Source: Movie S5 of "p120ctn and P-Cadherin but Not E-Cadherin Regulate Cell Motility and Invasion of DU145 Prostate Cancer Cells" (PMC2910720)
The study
The authors use siRNA to deplete adherens junction proteins (p120-catenin, E-cadherin, P-cadherin, β-catenin, α-catenin) in cultured human epithelial cells, mainly the prostate cancer line DU145, and test what this does to cell-cell adhesion, migration and invasion.

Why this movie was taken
It is the control for the scratch-wound assay, to be compared with a separate movie of p120-catenin-depleted cells. DU145 cells were transfected with a non-targeting control siRNA. About 56 h later a confluent monolayer was wounded with a pipette tip and filmed at 37°C and 5% CO2. Single panel, phase contrast, no fluorescent marker; the grey levels report no specific protein. One image every 10 min; the printed clock (read as h:min:s) runs from 00:00:00 to 17:00:00, although the text says 16 h. Printed scale bar 50 µm. The first frame shows the cell-free scratch running roughly vertically, with monolayer on the left and right.

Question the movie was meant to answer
How do control cells behave after the monolayer is scratched, in their movement, their contacts with neighbours and the area they occupy?

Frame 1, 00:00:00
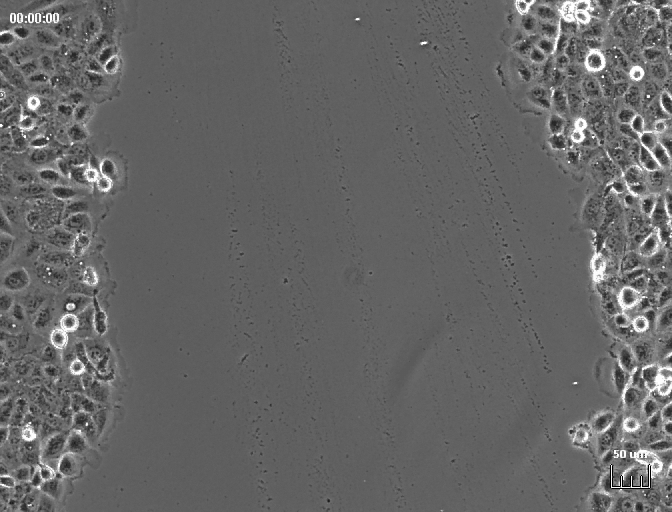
This is a sheet of DU145 prostate cancer cells that still behave as an epithelium. In such cells, E- and P-cadherin bind neighbours together, p120-catenin holds the cadherins at the surface by limiting their internalisation, and β- and α-catenin couple them to actin. Wounding gives the edge cells a free side. Typically, Rac- and Arp2/3-driven actin assembly then pushes out lamellipodia there, while junctions transmit pull to the rows behind. Because the control siRNA should leave the junction proteins intact, the movie asks whether these cells advance as a connected sheet, and whether they cover ground by moving, spreading or dividing.

The two monolayers now face each other across roughly 500–650 µm of cell-free substrate, with streaks probably left by the pipette tip. Behind the margins the cells are tightly packed and polygonal, touching on all sides, consistent with working adhesion, though phase contrast cannot show the junction proteins. Many edge cells already extend thin, flat lamellae into the gap, so the response to free space has probably begun before filming, while a few margin cells remain rounded or ragged, perhaps damaged by the scratch. The round, refractile cells within the sheet could be in mitosis or dying; one frame cannot tell.

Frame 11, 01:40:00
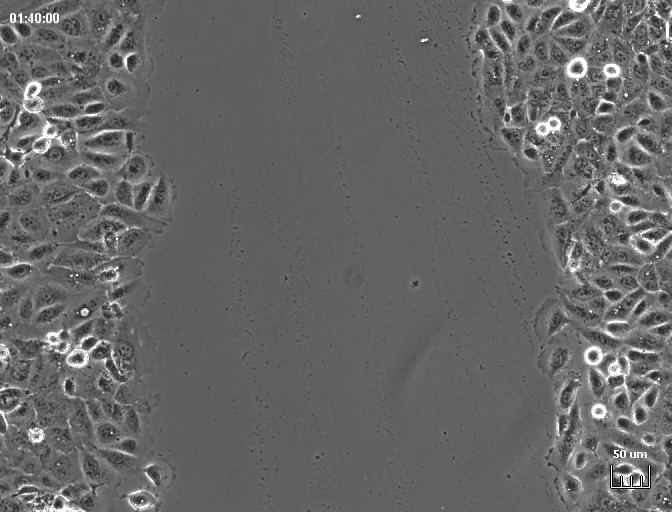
Both wound edges are now advancing as connected sheets, moving mostly 40–60 µm in 100 min, or about 30–35 µm/h averaged along each front. Edge cells keep broad, flat lamellae on the free side, consistent with actin-driven protrusion. Rows behind follow, but more slowly: cells 60–200 µm inside the margins move wound-ward at about 12–18 µm/h. Roughly half of the first advance is therefore carried by the sheet as a whole, and the rest by spreading near the edge. Intact junctions probably transmit the pull, though follower cells may also crawl. Many cells in the left sheet have become longer, often pointing into the gap, and look larger, which fits the spreading.

On the left, a few cells pushed ahead as a small tongue, and adjacent cells stayed with them. At the lower left margin, by contrast, one cell with its own lamella has come away from the sheet since about 01:20. The ragged cell on the lower right margin flattened back into the edge by about 00:50, so it was not fatally damaged. One cell near there has newly rounded up, perhaps entering mitosis, but division cannot explain an advance this fast.

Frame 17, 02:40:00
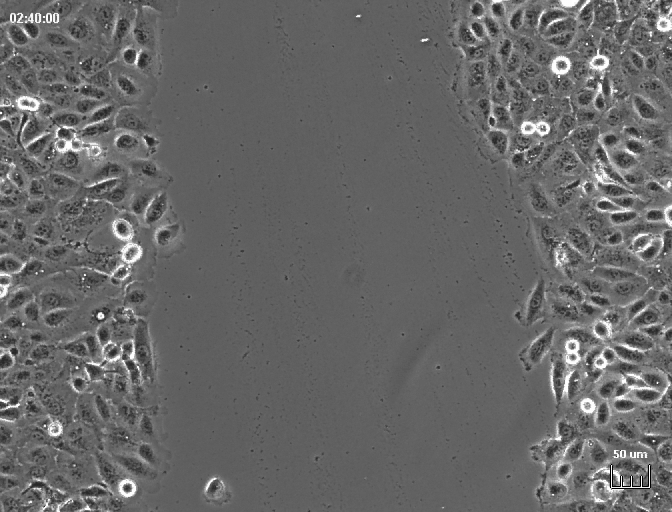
The sheets keep advancing together, but contacts at the free edge prove remodelable, and the cell that had come away at the lower left margin has left altogether. It crawled about 80 µm in the hour behind its own lamella. The upper right edge gained roughly 25 µm and the left mostly 10–20 µm, so a cell free of its neighbours can move faster than the sheet. On the lower right, two leading cells changed from broad to spindle-shaped and clefts opened beside them; their side contacts probably yielded to traction. Such loosening does not require loss of p120-catenin.

Behind both fronts, cells up to about 200 µm inside now move wound-ward at roughly 10–15 µm/h, close to the speed of the margins, so early spreading is giving way to coordinated movement. At the left margin, two cells rounded up in succession, the first drawing in a long process, and a third rounded lower down by 02:10. Their smooth, bright outlines suggest mitotic entry, though detachment is possible. On the lower right, one round cell became an equal pair, probably a division.

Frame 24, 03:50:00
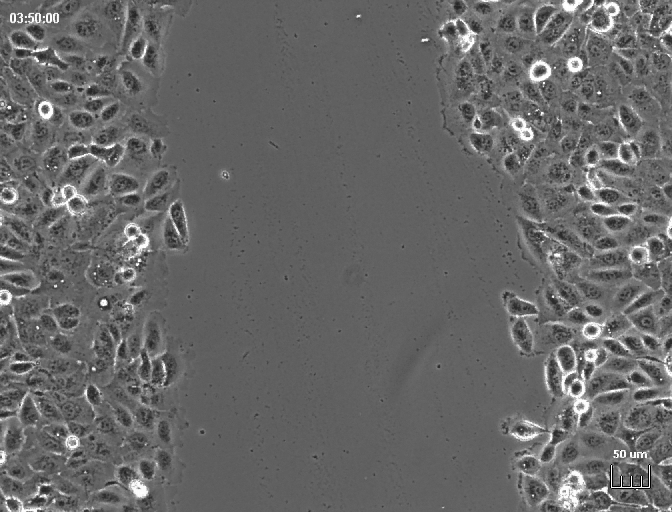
The sheets keep closing in together, and edge contacts prove reversible: they loosen and re-form while cells migrate. On the lower right, the two spindle-shaped leaders shortened, drew toward each other and now touch, so their earlier separation was temporary, consistent with retained cadherin adhesion. Just below, another cell has pulled forward but remains tethered by a narrow tail, probably stretched between front traction and rear adhesion. At the left edge, the two leaders of the tongue have come to lie flank to flank. The detached lower-left cell did not rejoin; it turned and crawled out of view.

Division occurs without breaking the margin. At the left edge, an elongated cell rounded within about 10 min, became two by 03:10, and its daughters have since flattened side by side. The cells that had rounded along the left margin also divided, at about 03:00 and 03:30, as did the one at the lower left by 03:00, so these roundings were mitotic. The lower-right pair flattened and stayed in the sheet.

The upper right margin gained roughly 20 µm and the left mostly 10–30 µm, slower than at first.

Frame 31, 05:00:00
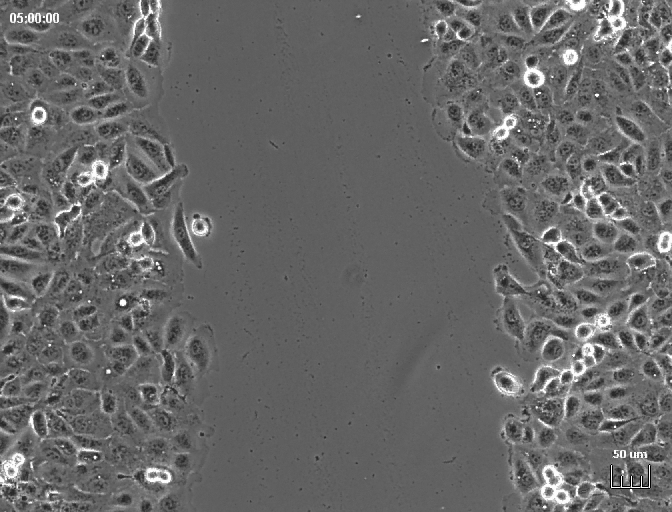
The sheets keep advancing as connected fronts, but progress is uneven and a few edge cells lose their contacts. At the lower right, the tethered cell's tail let go between 04:10 and 04:20. The cell shortened and rounded almost at once, as expected when rear tension is released, then travelled about 45 µm along the margin and is flattening again without rejoining. The two reunited leaders above it stay together, and cells behind them have closed part of the cleft.

At the left edge, the two tongue leaders that lay flank to flank parted between 04:30 and 04:40. One rounded within 10 min and now sits beside the margin; the other is stretched along it. The rounded cell is therefore a former leader that gave up its adhesions, perhaps for mitosis, and not a new arrival.

The lower left edge gained roughly 30–40 µm as a cell with a broad lamella moved forward, while the uppermost left edge barely advanced. The upper right edge gained about 10–20 µm. In the left centre, cells lengthened toward the gap. A lower left pair that had divided earlier is still round.

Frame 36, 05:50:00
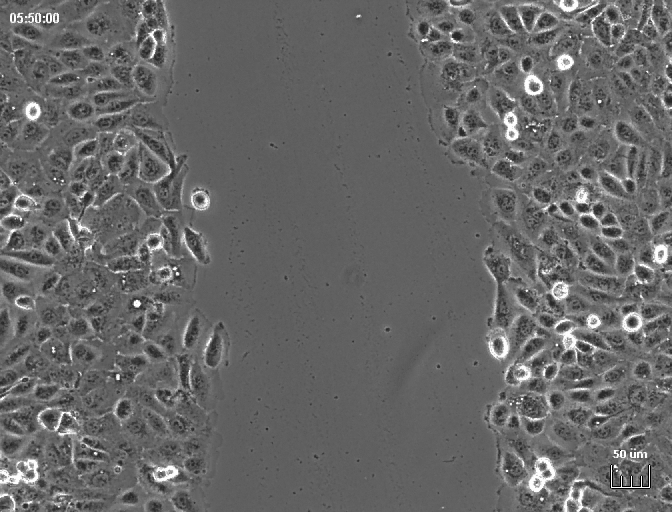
The control cells can re-establish contact after leaving the edge. The lower-right escapee rounded up by 05:20, spread a lamella at 05:30, then travelled about 40 µm back along the margin and now apparently touches the lower leader. Touching alone does not prove a new junction. The two leaders have stretched into an end-to-end chain along the margin, joined at a narrow waist, so their contact is probably bearing tension.

The sheets advanced slowly and unevenly, mostly 5–25 µm. On the lower left, the leading cell moved about 25 µm but narrowed and partly opened from its neighbours. At the upper left, compact bright cells flattened as their lamella extended, so spreading adds area. The stretched left-edge leader shortened while keeping a thin process to the sheet; its rounded former partner drifted along the margin without flattening.

In the upper right, round cells stayed put or turned while some flat edge cells moved 10–20 µm wound-ward. The round cells are therefore probably only loosely attached and do not report the motion of the sheet.

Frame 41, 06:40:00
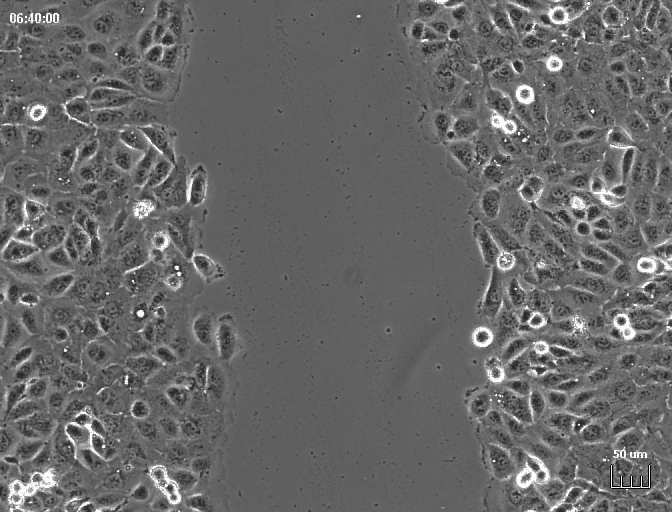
The sheets keep closing together, with most edge stretches gaining about 10–25 µm, including the previously slow upper left edge. There a broad lamella spread ahead of several compact cells, so sheet movement and spreading combine.

At the left edge, the rounded former leader settled against the margin and elongated from about 06:10 without dividing. Its rounding was therefore a temporary loss of adhesion in a viable cell, and it could re-adhere. Its stretched partner pushed a new lamella into the gap while still joined to the sheet by its rear. On the lower right, the escapee rounded fully by 06:00 and now sits clear of the leader, so that touch did not become a lasting junction; the smooth rounding may be mitotic. The two leaders held their chain until at least 06:30.

Behind the right front, a round cell divided around 06:20. A mottled round cell travelled about 70 µm across the sheet to the edge in an hour, so it is probably loosely attached on top. Newly ragged, bubbly cells in both sheets are probably blebbing and dying, so cell loss accompanies division.

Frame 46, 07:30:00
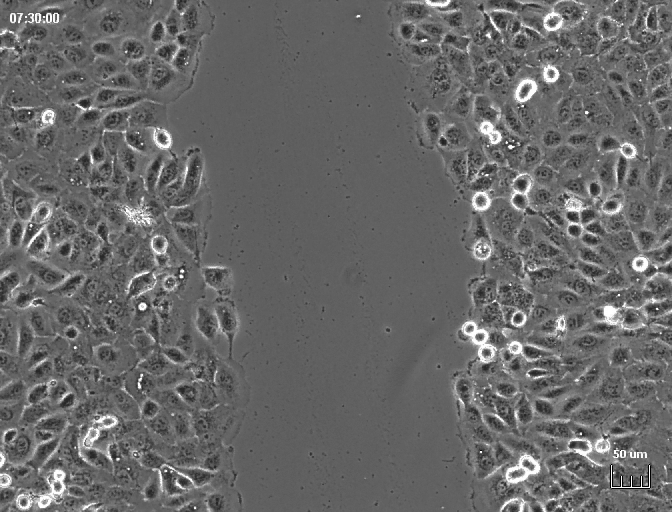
The control cells divide while the sheets keep migrating, and the lower-right escapee now explains itself. It lengthened at 07:00, bubbled briefly, probably cytokinetic blebbing, and was a round pair by 07:20. Its rounding was therefore probably mitotic, which would also account for its loss of contact with the leader without any failure of its junction proteins.

The leaders' chain did fail. It parted between 07:00 and 07:10, and the lower leader shortened and broadened against neighbours, consistent with released tension. The edge cell above the upper leader stretched, then rounded by 07:20; at the left edge an elongated cell also rounded. Both may be entering mitosis, which would temporarily remove traction there.

The upper left gained about 20 µm and the lower right roughly 15–25 µm, with the upper right slower. At the left edge, the re-adhered former leader has lengthened and lies flush beside its neighbours, supporting reincorporation. A blebbing cell in the left sheet has spread into granular fragments, strengthening the case for death.

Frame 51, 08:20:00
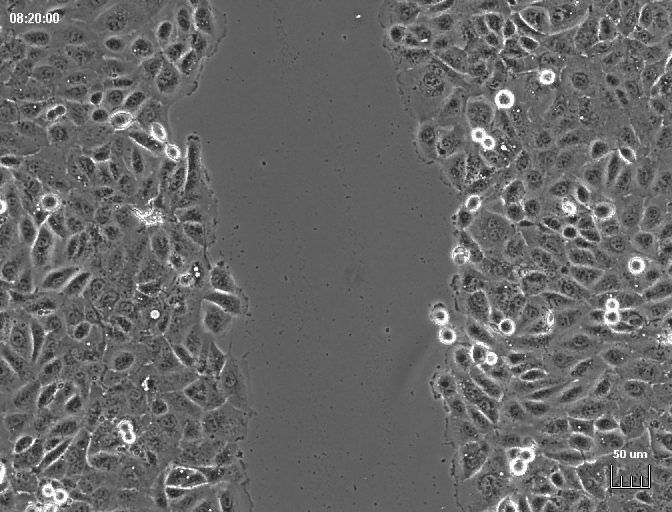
The control sheets keep closing while several rounded edge cells complete division, so the suspected mitoses were real. The rounded left-edge cell became two by 07:50, and its daughters are lengthening along the recess while still touching the sheet. At the right notch, the other rounded cell split by about 07:50, and one daughter has largely flattened. In the upper right sheet, a flat cell drew into a polygonal block by 07:50, showed a dark central bar, probably a metaphase plate, and divided by 08:10 without a gap opening around it.

The escapee's daughters behave differently: still round, they moved about 40 µm outward ahead of the margin. Without visible lamellae, they are probably weakly attached and perhaps partly pushed by advancing neighbours. A round cell just behind them flattened into the sheet by about 08:00.

At the mid-left edge, a leader lost its trailing process around 08:00, turned toward the gap and now lies against the cell above, again showing reversible contacts. The right edge gained about 20–30 µm along its middle and lower stretches but only about 10 µm near the top; the left mostly gained 5–20 µm. Division adds cells, but migration and spreading still explain most of the advance.

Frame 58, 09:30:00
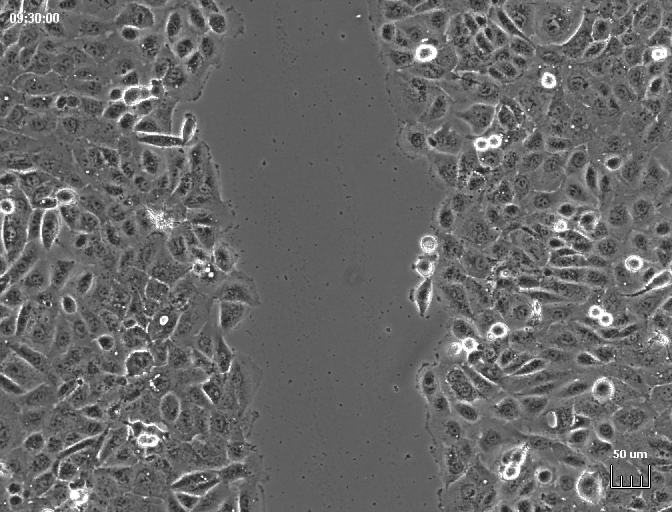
The control sheets keep closing in as coherent fronts, and newly divided cells are regaining adhesion and shape. The right margin gained roughly 15–25 µm, less at the top; the left gained about 10–20 µm, mostly behind broad lamellae.

At the left recess, the upper daughter flattened into the sheet between 08:40 and 09:00. The lower one became a spindle by about 09:00 and stands at the tip of an older, elongated neighbour. The second right-notch daughter also flattened into the margin, helping fill that notch. The escapee's daughters drifted along the front; one became a spindle by 09:20, and the other now shows short processes, so they are starting to spread, but neither has clearly rejoined the sheet.

Not every round cell is held by the sheet. A granular one shifted about 45 µm off the right edge between 08:30 and 08:40. A large round cell in the upper right sheet, round since filming began, vanished from its place between 08:20 and 08:30 as a matching one appeared some 120 µm away near the edge. If it is the same cell, that is far too fast for crawling, so it probably lies loosely on top. Two pairs deeper in the right sheet also stay round, one since its division around 06:20. In the lower left sheet a cell divided around 09:40 times, its two halves forming beside an older round pair.

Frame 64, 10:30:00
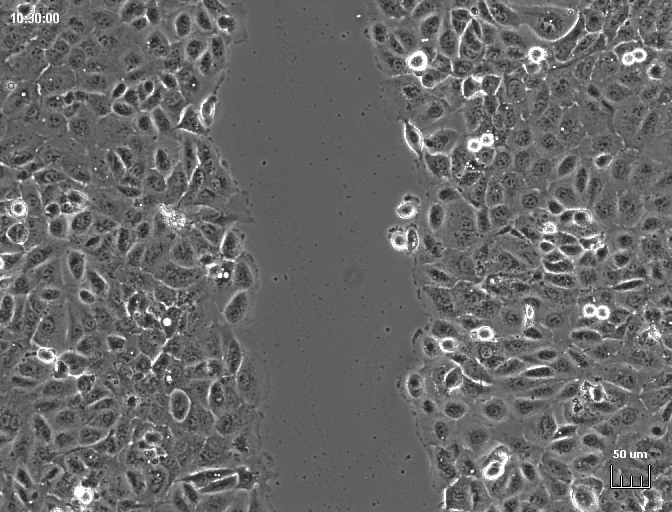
The control cells can divide while staying seated in the sheet, and the fronts keep closing unevenly. In the upper right sheet, a flat cell drew into a sharply outlined block by about 10:00. It showed a dark central bar, probably a metaphase plate, and became two by 10:30. No gap opened around it, consistent with junctions persisting through division. A round cell farther back also divided. At the lower right, a smooth round cell split into two bodies at about 10:00 amid vigorous blebbing. This fits cytokinesis better than death, though its fate is not settled.

At the left recess, the elongated neighbour broadened into the margin. The daughter at its tip rounded by about 09:50, then lengthened against the edge, so the recess filled. The left gained up to about 30 µm there and mostly 5–15 µm elsewhere; the right gained up to about 20 µm, most of it in the lower half. One upper right leader pulled in its lamella and narrowed within about 10 min.

The detached spindle outside the right margin re-rounded by 09:50 and moved about 70 µm along it, so its attachment remains weak more than three hours after the division.

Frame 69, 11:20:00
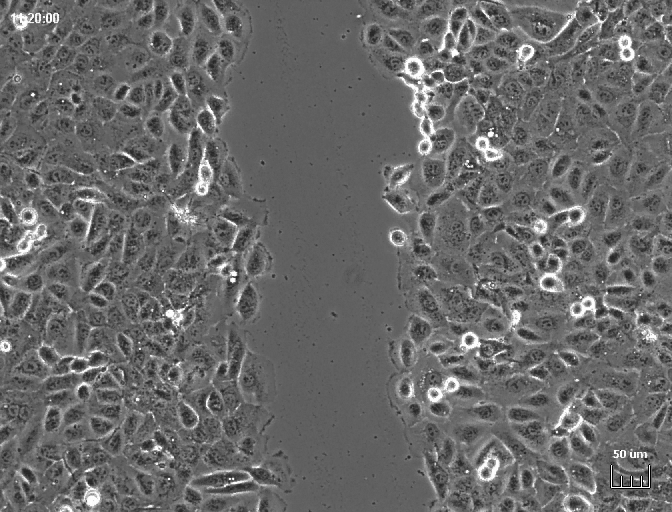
Division at the edge now costs the control sheet ground locally, while migration continues elsewhere. At the upper right margin, a spindle-shaped cell rounded by 10:50 and became a pair by 11:00. Just above it, a broad edge cell lost its lamella from 10:40, narrowed into a bright column and appears two-bodied by 11:20, probably also dividing. That stretch retreated roughly 40 µm, as expected when mitotic cells give up traction and spread area, yet the cells remain a chain along the sheet. The middle right margin gained up to about 25 µm and the left mostly 10–20 µm.

Inside the sheets, divisions leave no gap: one cell near the lower right margin rounded and split in place, and one behind the left margin probably did too. The block-shaped cell's daughters flattened within about 30 min, and the two halves of the blebbing lower-right cell also flattened by about 11:10, confirming division there. A doublet near the block has been round since filming began, so it probably lies loosely on the sheet and is not a slow post-mitotic pair.

Of three loose cells outside the right margin, two moved along it and are now spreading angular processes; the third remains round. Recovery of attachment is again possible, but rejoining is unproven.

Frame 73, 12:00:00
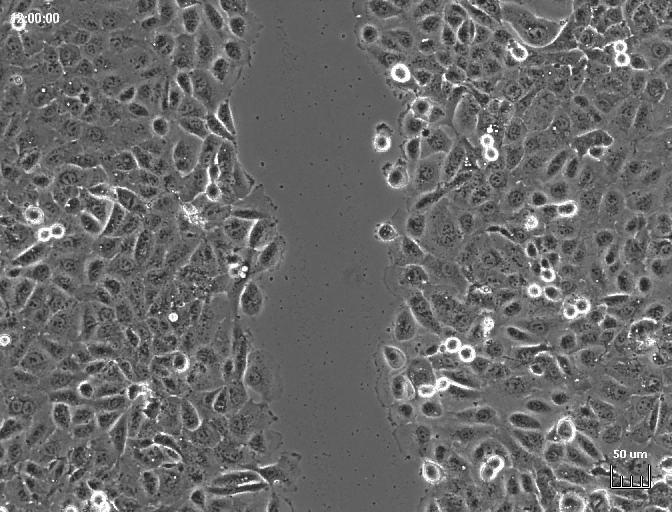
The control sheet is beginning to recover the ground it lost to division. In the upper right, the bright chain of rounded edge cells dimmed and flattened stepwise, and by 12:00 its members had thin lamellae on the wound side, regaining roughly 10–20 µm. The bright column resolved into two separate cells by about 11:40, so it was dividing too. This supports temporary loss of spread area and traction during mitosis, not lasting loss of adhesion. The large round cell just above is still round, but shifted about 15–20 µm wound-ward.

The loose cells remain unstable. The upper angular one rounded by 11:30 and travelled about 45 µm along the margin, its lower companion rounded by 12:00, and the formerly round third cell now has short processes near the edge. Spreading again proved reversible.

Two round cells in the right sheet became pairs, by 11:30 and 11:40, without opening gaps; a lower-right edge spindle began to shorten and round at about 11:50, perhaps entering mitosis. Elsewhere both fronts gained mostly 10–20 µm behind broad lamellae. In the lower left sheet, a cell drew in at 11:40 and by 12:00 had become two bodies with blebs between them, probably cytokinesis.

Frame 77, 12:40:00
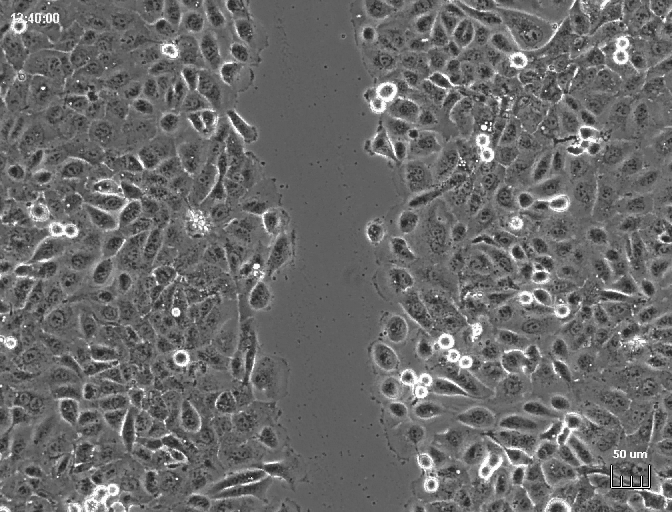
The control cells are regaining contact after detachment, and the fronts have narrowed the gap to roughly 100–130 µm across the middle. Of the three loose cells outside the right margin, the middle one spread from about 12:10 and by 12:40 was a flat, angular cell lying against the edge with a process on the free side. This is the clearest candidate so far for rejoining, though phase contrast cannot prove a cadherin junction. The upper one stayed round, moved about 50 µm along the margin and reached the large round cell. That pair is therefore an encounter, not a division. The third alternated between spindle and round shapes while staying outside.

The lower-right edge spindle did divide, becoming a pair by 12:30 that still touches the margin. Deep in the right sheet, an angular cell contracted from about 12:00, was two-lobed by 12:30 and is now two bodies with a ragged outline, probably a blebbing division in place. Most of both fronts gained 5–15 µm, with lamellae still leading.

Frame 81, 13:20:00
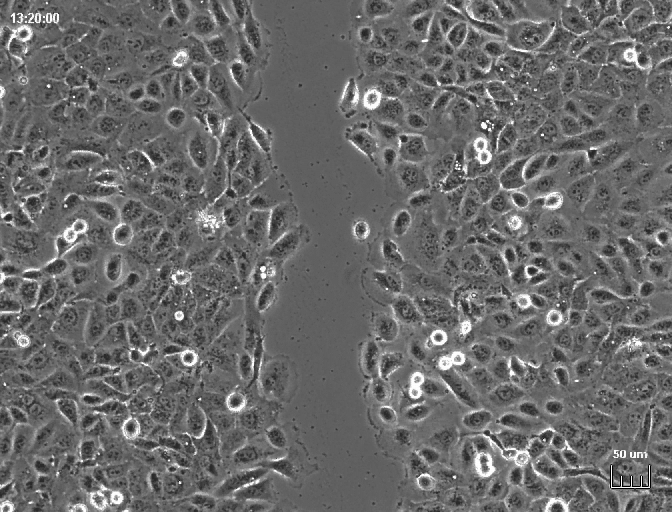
The control cells again recover from detachment, with different outcomes outside the upper right margin. One of the two round cells that met there flattened between 12:50 and 13:10 into a spindle on the wound side; contact had made its identity uncertain, but it is probably the loose one. The angular cell below kept its rear against the edge while moving about 20–25 µm wound-ward, strengthening the case for rejoining. The third stayed poorly spread and now lies round, clear of the margin.

At the lower right, a round cell flattened from 12:50 and wedged between edge cells as a triangle, while its two round neighbours did not spread. Both daughters of the edge spindle are flattening too.

Three cells in the left sheet newly rounded without opening gaps, probably entering mitosis. The two bodies deep in the right sheet flattened into parallel cells by about 13:10, which confirms a division whose daughters respread within half an hour. Fronts gained mostly 10–20 µm, leaving roughly 80–110 µm in places.

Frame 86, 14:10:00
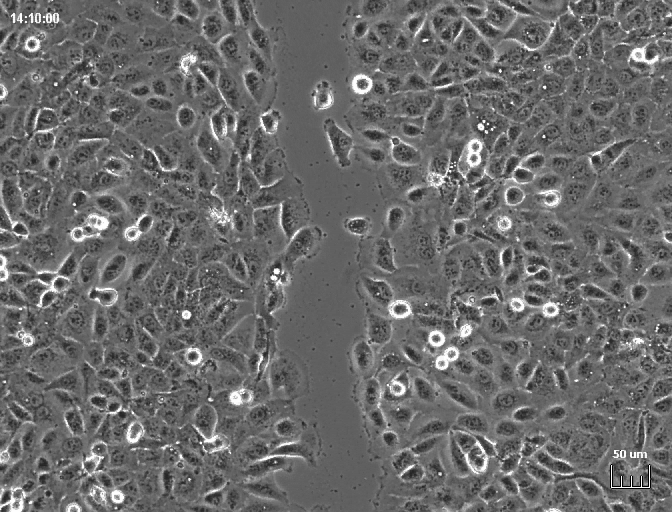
The control sheets keep closing, but the angular cell that seemed to rejoin outside the upper right margin has pulled away. It moved about 30 µm wound-ward and by 14:10 its rear had no clear contact with the edge, so my stronger case for rejoining was premature. The loose spindle above it rounded by 13:30 against the round cell, separated by 13:50, and is now an angular body in the gap. The third has regained a pointed shape beside the margin. Touch can thus be brief, and these cells lack lasting adhesion.

Two of the three rounded left-sheet cells did divide, becoming pairs by 13:40 and 13:50 without opening gaps. The third turned ragged at 13:50–14:00, then compacted into bright bodies: blebbing cytokinesis or death are both possible. A right-edge cell rounded by 13:50, perhaps entering mitosis, and an upper left edge spindle shortened into a compact cell.

Most fronts gained 10–20 µm behind lamellae, leaving roughly 50–60 µm at the narrowest places.

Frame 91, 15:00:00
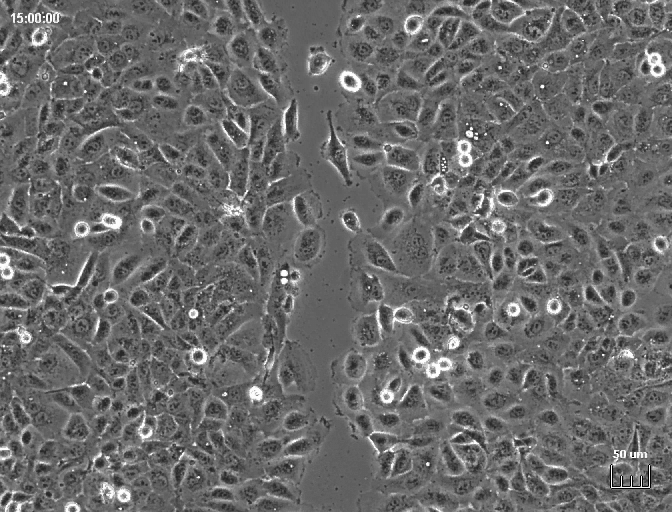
The control sheets have nearly met at the lower end of the wound. Opposing lamellae are only about 10–20 µm apart at the closest point, although no contact is yet visible. The lower right front advanced most, roughly 20–40 µm, while much of the left gained 5–15 µm, so traction and protrusion still vary along each edge.

The rounded right-edge cell did divide, becoming a pair by 14:20. One daughter has flattened between margin cells and the other is flattening, without the front retreating. The compact upper left edge cell stretched into the gap, shortened, then settled as a spindle along the margin.

The upper loose cell lengthened until it nearly met the cell below around 14:30, then rounded and moved away. The lower one stretched to about 100 µm, so it is well attached to substrate even without secure neighbours. The third rounded, then regained a point toward the right edge.

The ragged left-sheet cell has stayed one compact, bright body, which now favours death over cytokinesis.

